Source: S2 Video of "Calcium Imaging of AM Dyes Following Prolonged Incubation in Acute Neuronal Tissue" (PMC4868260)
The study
The authors load acute rodent brain slices and wholemount retinae with calcium AM dyes, keep them in a recovery chamber with controlled pH, temperature (16°C), carbogen and bacteria levels (the "Braincubator"), and image calcium signals either <4 h or >24 h after dissection.

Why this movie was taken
It is the >24 h retina example; a companion movie shows retina at <4 h. The tissue is wholemount retina, according to the text from rd/rd mice, whose photoreceptors degenerate by 4 weeks of age. Papain was used to remove the inner limiting membrane before loading. The dye is probably Fura-2 AM (340/380 nm ratio), as in the matching figure of the ganglion cell layer, but the caption does not name it. Colour is probably a pseudocolour of calcium change, blue for low and red for high. Single panel. Printed labels give the tissue age and mark "30 mM KCl", a high-potassium stimulus used to depolarise cells. Acquisition was 0.3-3 Hz in general; playback speed and scale are not given.

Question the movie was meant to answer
What calcium activity, if any, do cells in this retina show without stimulation and with KCl, more than 24 h after dissection?

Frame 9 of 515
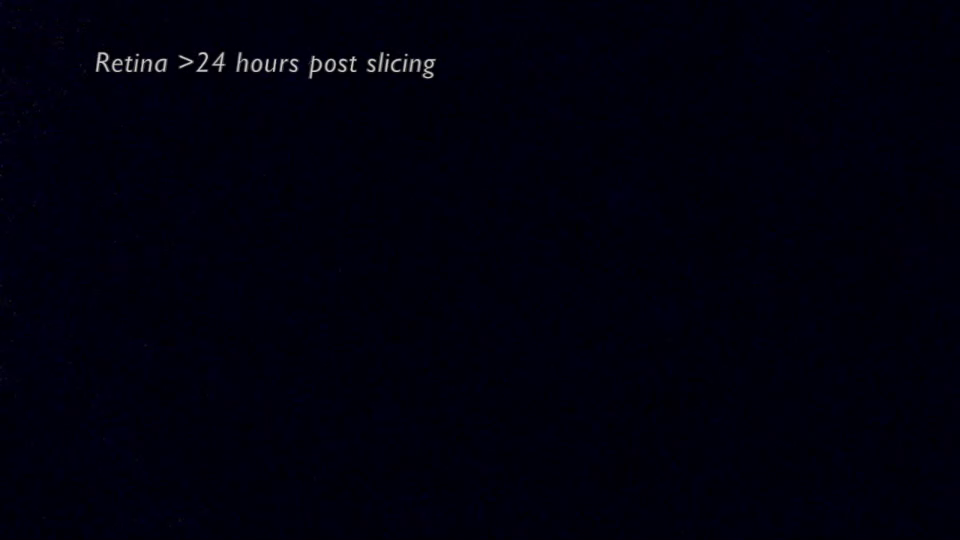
The retina here is an isolated wholemount, probably viewed at the ganglion cell layer, where retinal ganglion cells and displaced amacrine cells lie beneath the inner limiting membrane that papain has removed to let dye in. In rd/rd mice the photoreceptors die, so in mature tissue any activity should come mainly from the surviving inner circuit of bipolar, amacrine and ganglion cells, which in other studies of rd retina can fire spontaneously. Living cells pump calcium out and into stores, holding it near 100 nM inside against millimolar levels outside. Esterases in these cells trap the AM dye, probably Fura-2, which then reports calcium entering through voltage-gated channels or released from stores. Raising potassium to 30 mM will shift the potassium equilibrium potential and depolarise cells directly, testing whether membranes, channels and calcium gradients have survived more than 24 h.

At this moment no cell shows a calcium rise: the signal is uniformly near its floor, with only faint noise and no distinguishable somata. That fits quiet cells at baseline if the display shows change from rest, but dead or poorly loaded cells, or a video fade-in, would look the same, so viability is still untested.

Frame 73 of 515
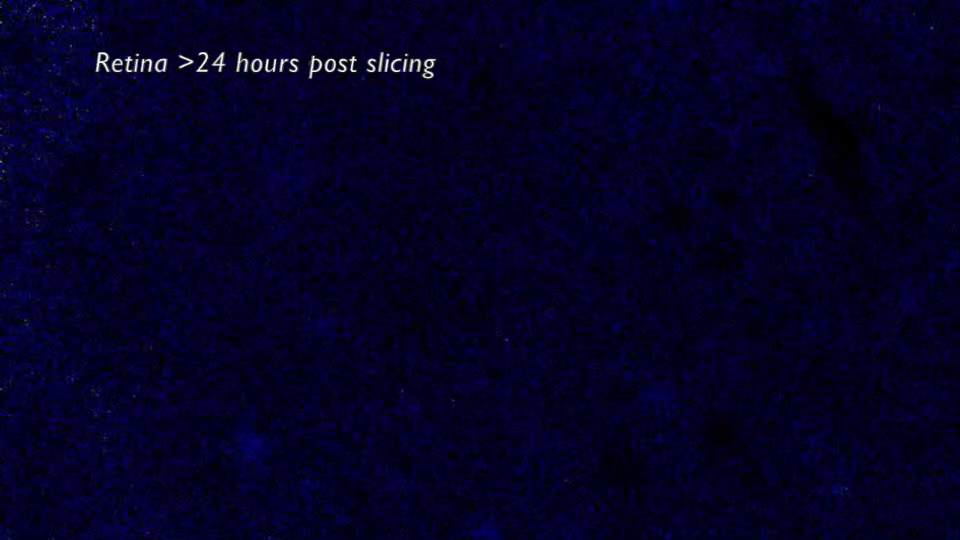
A few scattered cells in this >24 h retina are now raising their calcium without any KCl, and most bring it back down. One soma rises early, stays up for much of the interval, then fades into the background. A second, toward the nearby edge of the field, brightens briefly and subsides; a third, cut by another edge of the field, also rises and falls back close to baseline. A distant fourth appears later and wavers while still raised. These rises sit low on the scale and are not synchronous, which argues against a propagating wave or a lamp or bath change affecting every cell.

Probably these are ganglion or displaced amacrine cells whose spontaneous firing opens voltage-gated calcium channels, with pumps and exchangers then clearing the calcium. Store release, or glial cells, could produce the same signal. Recovery suggests that these few cells still regulate calcium; the silent majority remain untested.

An elongated strip and several round profiles sink below their surroundings during this interval. If the display shows change from a reference, they are sites whose signal has slipped below it, so darkness alone does not mean missing dye or dead cells; the strip's shape could still be that of a vessel. The earlier uniform darkness was at least partly the video fade-in.

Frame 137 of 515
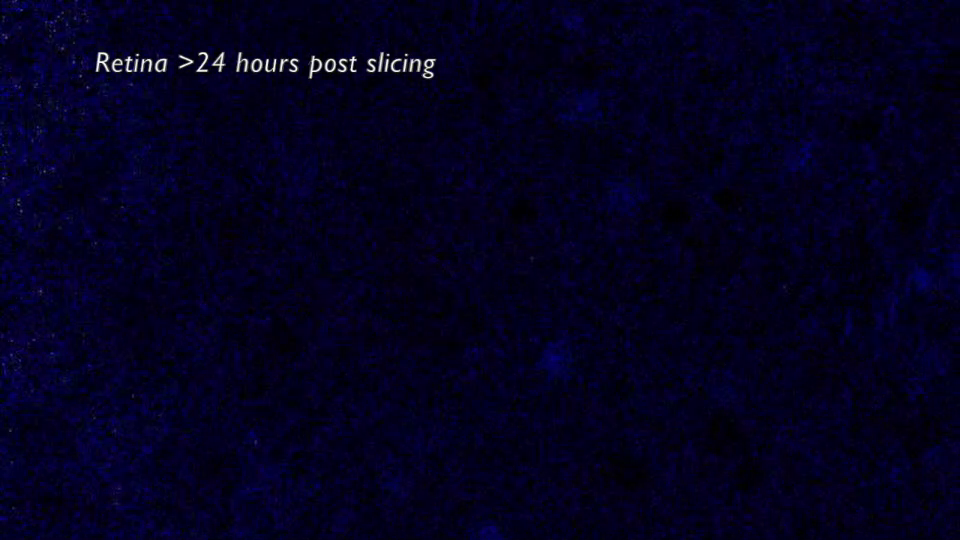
Unstimulated activity continues in this >24 h retina, spreading to new cells while some earlier ones become active again; the layer as a whole is not recruited. The distant soma rises further, peaks soon after the last note and then returns to background, and the edge-cut soma makes a second, larger rise that only slowly weakens. The first soma of the movie, silent at the last note, rises again to about half its earlier height and stays there. New cells join: one beside the dark strip, another deeper in the field that soon subsides, and late in the interval a compact soma in mid-field and a small group near the lower end of the strip.

Staggered rises, individual recoveries and repeats in the same cell fit intrinsic or synaptic firing in single cells or small groups, with calcium entering and then being cleared. The group might share synaptic or gap-junction input, as circuits in other rd retinas do, but near-coincidence alone cannot show it.

The dark strip briefly fades and even exceeds its surroundings while the nearby group rises. A local signal change, or slight local tissue movement affecting both, therefore fits better than an inert, unloaded structure. KCl has not yet been marked.

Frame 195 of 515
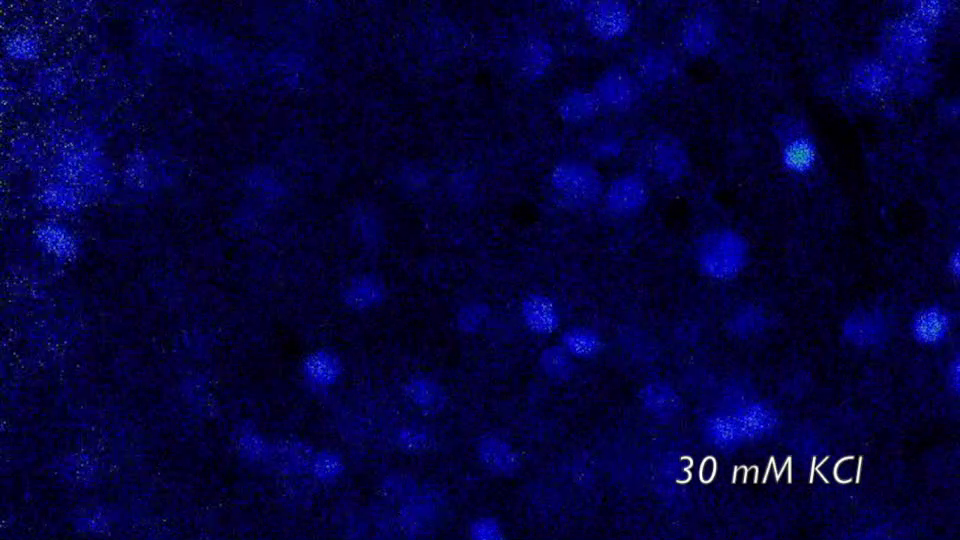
The retina now answers high potassium with a calcium rise in dozens of somata, many of them silent until now. Beforehand the layer quietens without becoming silent: the mid-field soma dims only partly, and a few others stay slightly raised. Many cells then begin rising about ten frames before the KCl label appears, probably because potassium arrived ahead of the caption; the <4 h companion movie shows the same order. The response climbs steeply and keeps recruiting: a large soma is raised early, while one near the margin beyond the dark strip joins later and soon overtakes it. The cell beside the strip climbs highest, still below mid-scale, and none has clearly recovered.

Raising potassium to 30 mM should move its equilibrium potential to roughly −40 mV, opening voltage-gated calcium channels. Staggered onsets probably reflect uneven potassium arrival and different channel complements; released glutamate or store calcium could add to the rise. Many cells thus retain calcium gradients and responsive membranes after 24 h, though some dark round profiles stay unresponsive.

The strip darkens again in the same place before the main response, so it is probably a persistent structure, possibly a vessel, whose signal can change.

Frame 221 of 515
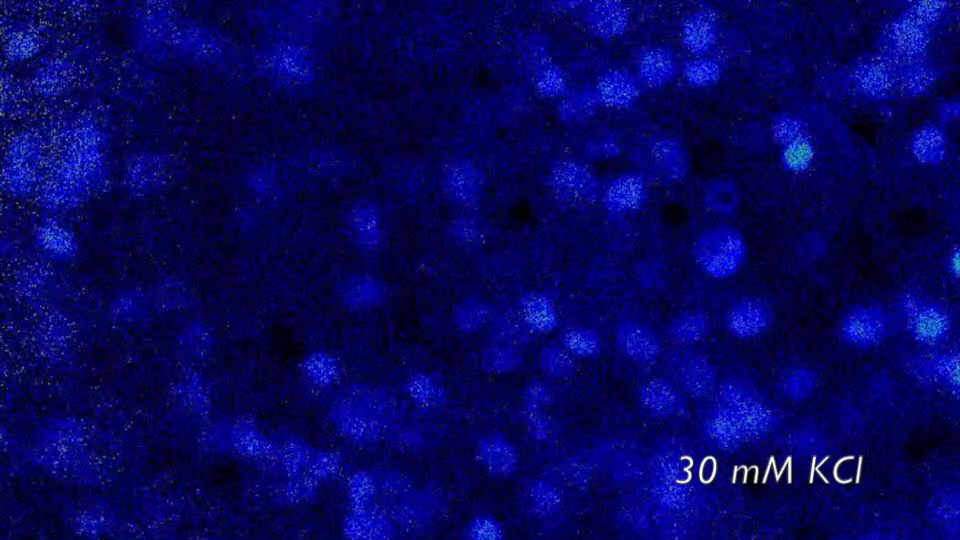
High potassium is still recruiting cells, while the earliest responders have settled onto a plateau. The brightest soma, beside the dark strip, levels off a little below mid-scale, and the large soma below it climbs only slightly. A dim neighbour touching the bright soma strengthens steadily, a cell nearer the field's edge emerges from background, and many somata across the layer join or brighten.

A plateau suggests that calcium entry and clearance are roughly balanced. Slowly inactivating L-type channels are likely carriers, though in rat ganglion cells N-, P/Q- and T-type channels and sodium-channel activity also added to a high-potassium rise (PMC3885580). Late cells may lie deeper, where potassium arrives later, or have fewer channels.

One dark round profile above the large soma gains a raised rim around a still-dark centre. This could be cytoplasmic calcium around a lagging nucleus, or swelling or a focus shift; other dark profiles stay unresponsive. In the same short period the strip climbs from well below the tissue beside it to clearly above it. Nearby somata do not move, so a whole-field shift does not explain this; a local signal rise, or a local movement or focus change, remains possible.

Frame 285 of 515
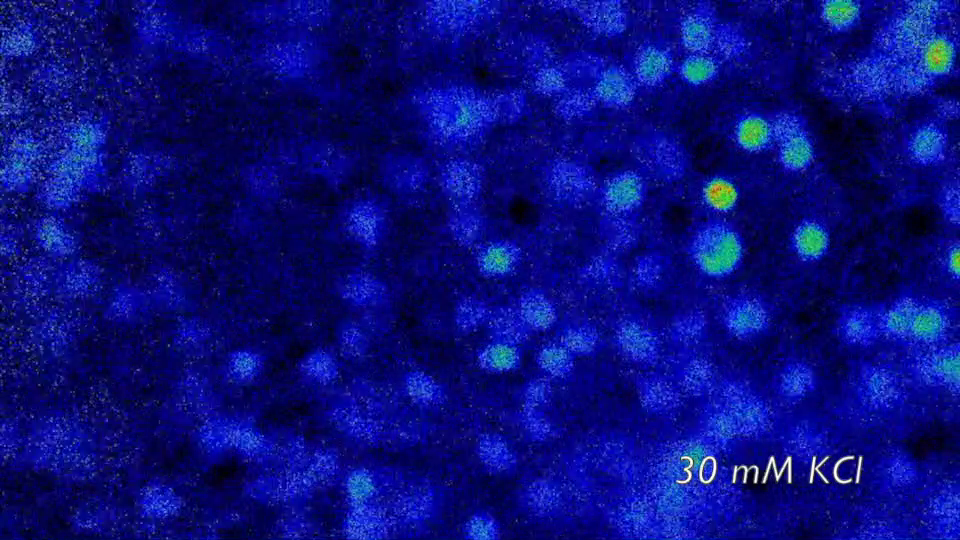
The retina now shows a second, delayed phase: several cells slow to answer potassium overtake the early responders. The rimmed dark profile fills from rim to centre within about ten frames, passes mid-scale in the first third of the interval, and keeps climbing more slowly into the upper scale. That sequence favours calcium entering the cytoplasm first and the nucleus later, a lag also seen with Fura-2 in cultured hippocampal neurons (PMC9795003), over a focus shift. Two further somata, one near the bright cell and one beside the large soma, climb more gradually and then level off, and others follow at the field's upper edge and corner and in mid-field. The bright cell itself dips slightly and then rises a little to about mid-scale, and most other cells gain, so the earlier plateau was only a pause.

Such late, large rises probably mean that entry outpaces clearance, perhaps with glutamate receptors or store release adding to channel influx. They could be early calcium overload; only recovery after washout would separate that from a strong healthy response. The large soma rises mainly on one side, perhaps because its nucleus is off-centre or another cell overlaps it. The dark strip sinks below its surroundings again, so its rise was transient. Several dark profiles remain silent.

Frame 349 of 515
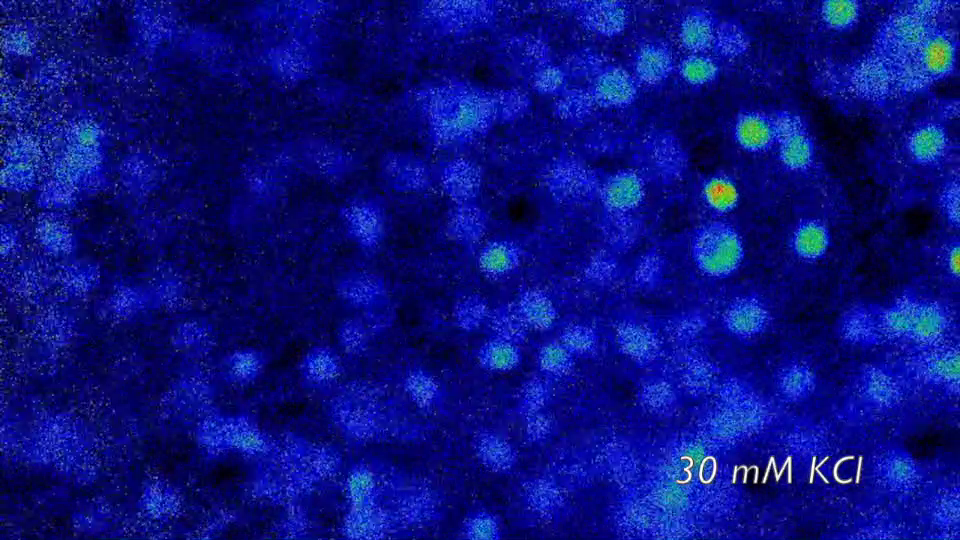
The retina has moved into a sustained phase under high potassium: most responding cells hold their calcium at levels set earlier, and recruitment has nearly stopped. The once-rimmed soma stays in the upper scale, while its bright neighbours and the large, one-sided soma stay near mid-scale. Two somata are clear exceptions: one near the field's edge, beyond the dark strip, climbs slowly to mid-scale, and a fainter one beside the KCl label also climbs while staying lower. About a dozen others gain by smaller amounts.

Such stable, cell-specific levels suggest that entry through slowly inactivating channels is matched by pumps, exchangers and mitochondrial uptake. That weakens my calcium-overload suggestion, since no cell visibly runs away, although dye saturation could hide a further rise in the highest cells. The slow climbers probably have weaker clearance or later access to potassium. No clear recovery appears while the KCl label remains, so clearance after washout is still untested, and several dark profiles remain unresponsive.

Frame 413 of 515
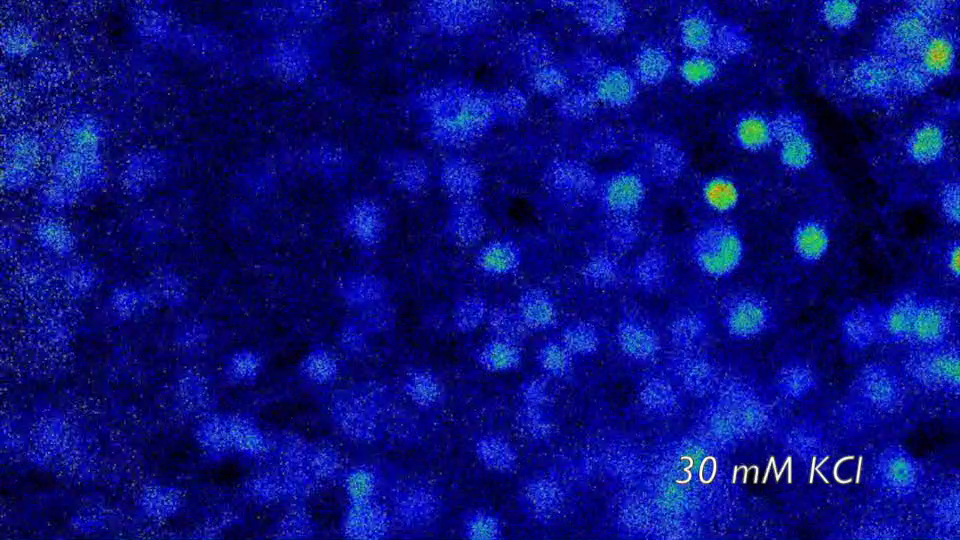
The retina is holding its high-potassium plateau, with most responding somata keeping the calcium levels they had already reached. The once-rimmed soma remains in the upper scale with perhaps a slight easing, and its neighbours and the large, one-sided soma stay near mid-scale. The soma beside the KCl label still climbs gradually, so not every cell has reached its plateau. A soma at the field's upper edge and a dimmer one beyond the large soma weaken slightly.

Depolarisation probably still drives calcium entry through slowly inactivating channels, balanced by pumps and exchangers. Small declines could mean that channels are inactivating or clearance is gaining, though slight focus drift would do the same. The flicker in the grainy margin opposite is noise, probably from weak dye signal, and does not show firing.

The dark strip stands out more clearly in the same place. It therefore looks like a persistent structure, perhaps a vessel, that twice gave a brief rise above its surroundings; this movie cannot say whether calcium or a local movement caused those rises. Washout recovery remains untested.

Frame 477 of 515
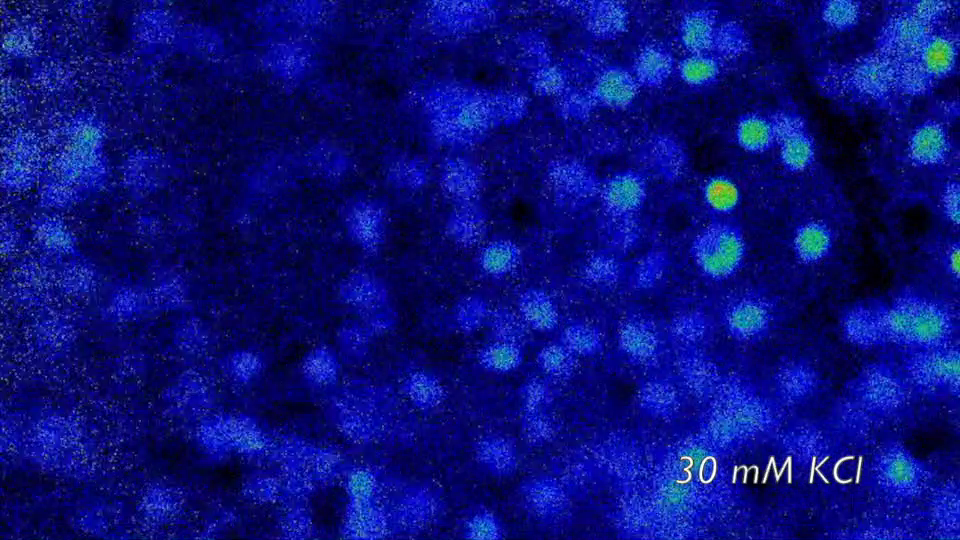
The retina's high-potassium plateau is still held by most cells, while a minority sag slowly, with no collapse and no abrupt recovery. The soma at the field's upper edge falls furthest down the scale. The once-rimmed soma eases in the upper scale, strengthening the hint in my last note, and the soma near the bright cell, the one close to the field's corner and one in mid-field also slip, while the bright cell and the large, one-sided soma barely change. The tissue between somata darkens a little in places.

Slow calcium-channel inactivation, with pumps and exchangers gaining on entry, would explain these declines. Dye loss, focus drift or a baseline shift could contribute, although reduced calcium in the surrounding processes is also possible. The soma beside the KCl label still gains slightly and most cells hold steady, which argues against a uniform drift explaining everything.

Most responders remain raised while the label persists, so this is not evidence of washout. The gentle easing further weakens the runaway-overload idea without proving full recovery.

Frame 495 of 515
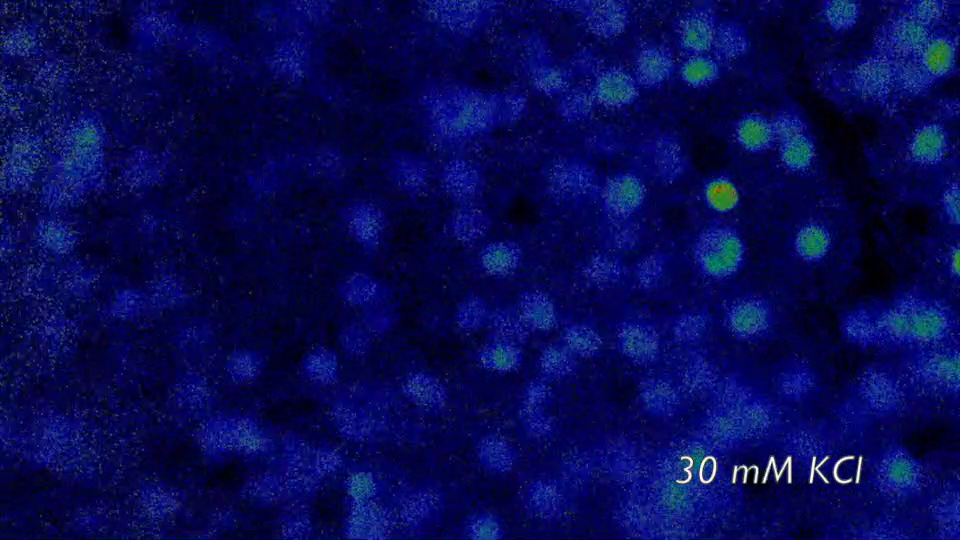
The retina is still holding its high-potassium response, and no cell visibly recovers. The dimming that begins midway is the video fading out: somata and background lose brightness together, yet each cell keeps its place on the calcium scale. The once-rimmed soma still reads in the upper scale, its neighbours near mid-scale, and the large soma keeps its one-sided rise. Before the fade, these cells are essentially steady, so the slow sag of the last note does not clearly continue over this short stretch.

Sustained channel entry is therefore probably still close to balanced by pumps, exchangers and mitochondrial uptake.

The movie ends with the KCl label still on, leaving washout recovery untested. It does show that, after more than 24 h, some cells produce reversible spontaneous calcium rises and many respond to depolarisation. The silent profiles could be dead, poorly loaded, lacking suitable channels, or not cells at all. The plateau alone cannot separate good regulation from mild calcium stress.

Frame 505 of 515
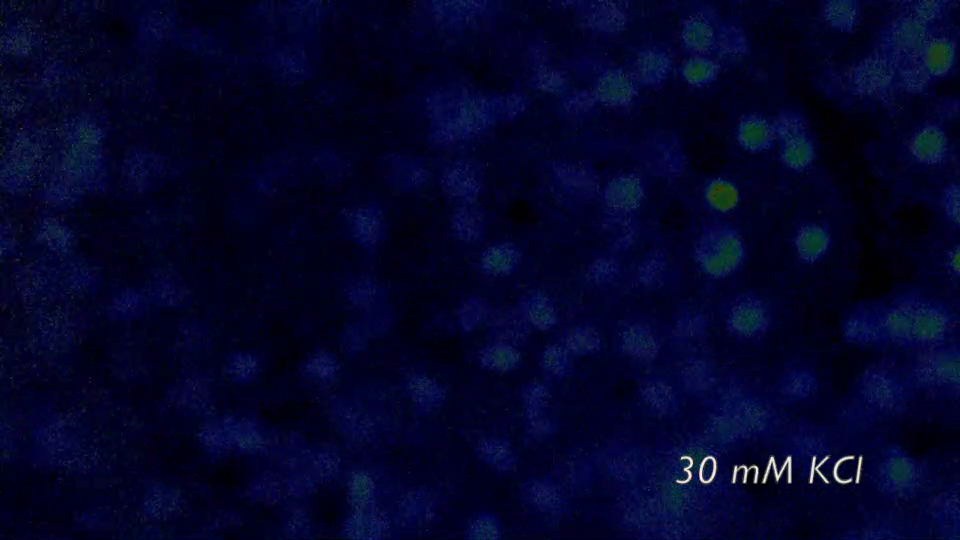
The retina shows no new calcium event here: responding cells apparently still hold their high-potassium plateau while the video fades out. Somata, the tissue between them and the silent areas all darken together, yet each cell keeps its place on the calcium scale. The once-rimmed soma still reads highest, its neighbours stay near mid-scale, and the large soma remains raised on one side. Cells clearing calcium should instead slide down the scale, each at its own pace. The KCl label stays much brighter than the tissue, so the fade is probably applied to the image layer first; a drop in dye signal or illumination could look similar, but would not mean falling calcium either.

Channel influx and clearance by pumps, exchangers and mitochondria are therefore probably still near balance, although small changes would now be hidden. The fade tells us nothing about washout recovery or the viability of the silent profiles.

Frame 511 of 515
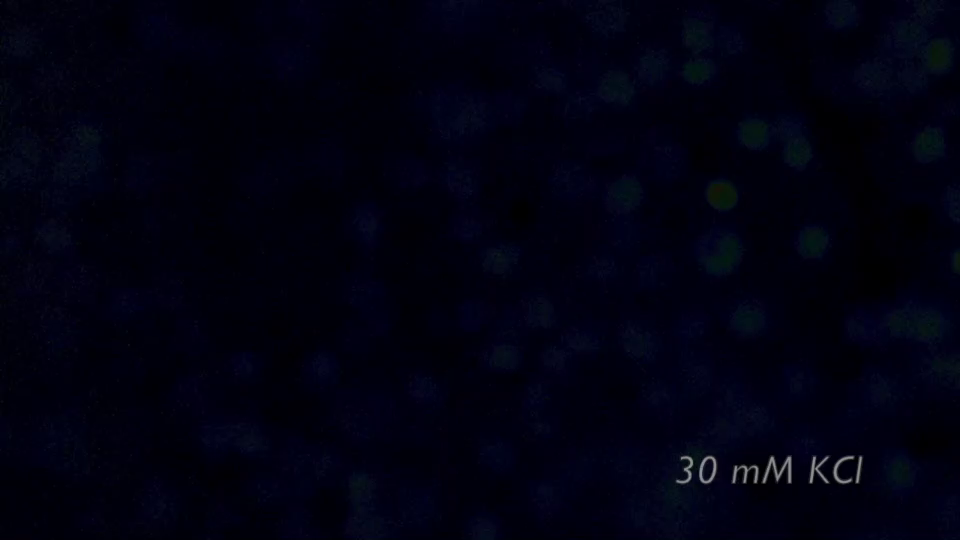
The retina shows no new calcium event over this short stretch, and its responding cells are probably still held near their high-potassium plateau. Somata and surrounding tissue go on darkening together, and the printed KCl label now dims as well. The label held its full brightness until shortly before the last note, when the tissue had already lost more than half of its own, so the image layer was faded first and the label afterwards. Text cannot respond to calcium or dye loss, so its dimming supports an edited ending, and the fading of the KCl label does not mark washout.

While still readable, the once-rimmed soma remains highest on the scale and the large soma keeps its one-sided rise. Weak responders disappear first because they began closest to black, so their loss is not evidence of calcium clearance. Any small change in the balance between channel entry and removal is now hidden, and recovery after washout remains untested.

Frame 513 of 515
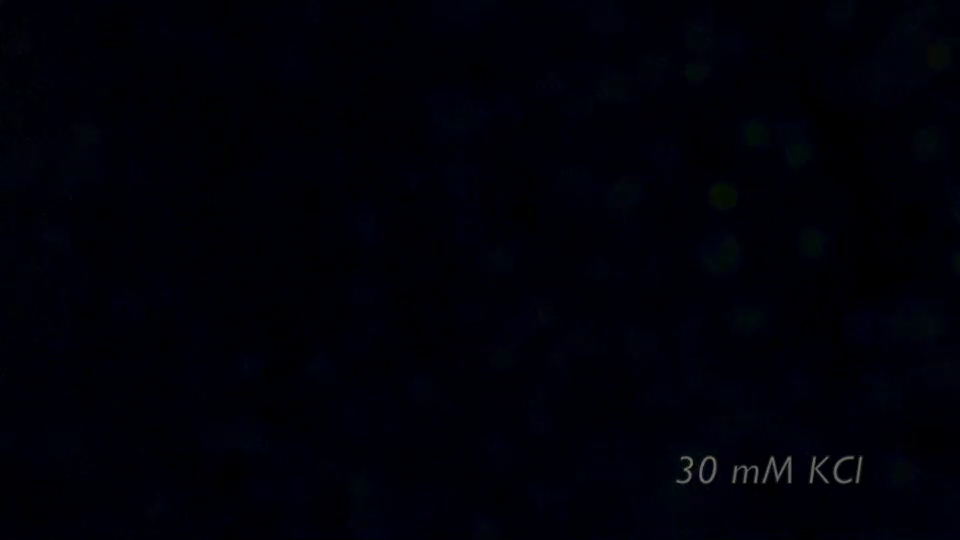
The retina shows no new calcium event in these last frames, and its responding cells are probably still depolarised and holding raised calcium as the video fades almost to black. The once-rimmed soma remains the highest responder, and its neighbours and the large, one-sided soma can still just be picked out, so the ranking of cells set during high potassium survives.

The once-rimmed soma now seems to read slightly lower on the scale. With so few intensity levels left, however, rounding and compression can shift the pseudocolour, so I would not read this as calcium clearance. Pumps and exchangers would also be unlikely to lower every cell, the tissue between them and the printed label together. The balance between channel entry and removal can no longer be judged, and with the KCl label still on, recovery after washout remains untested.

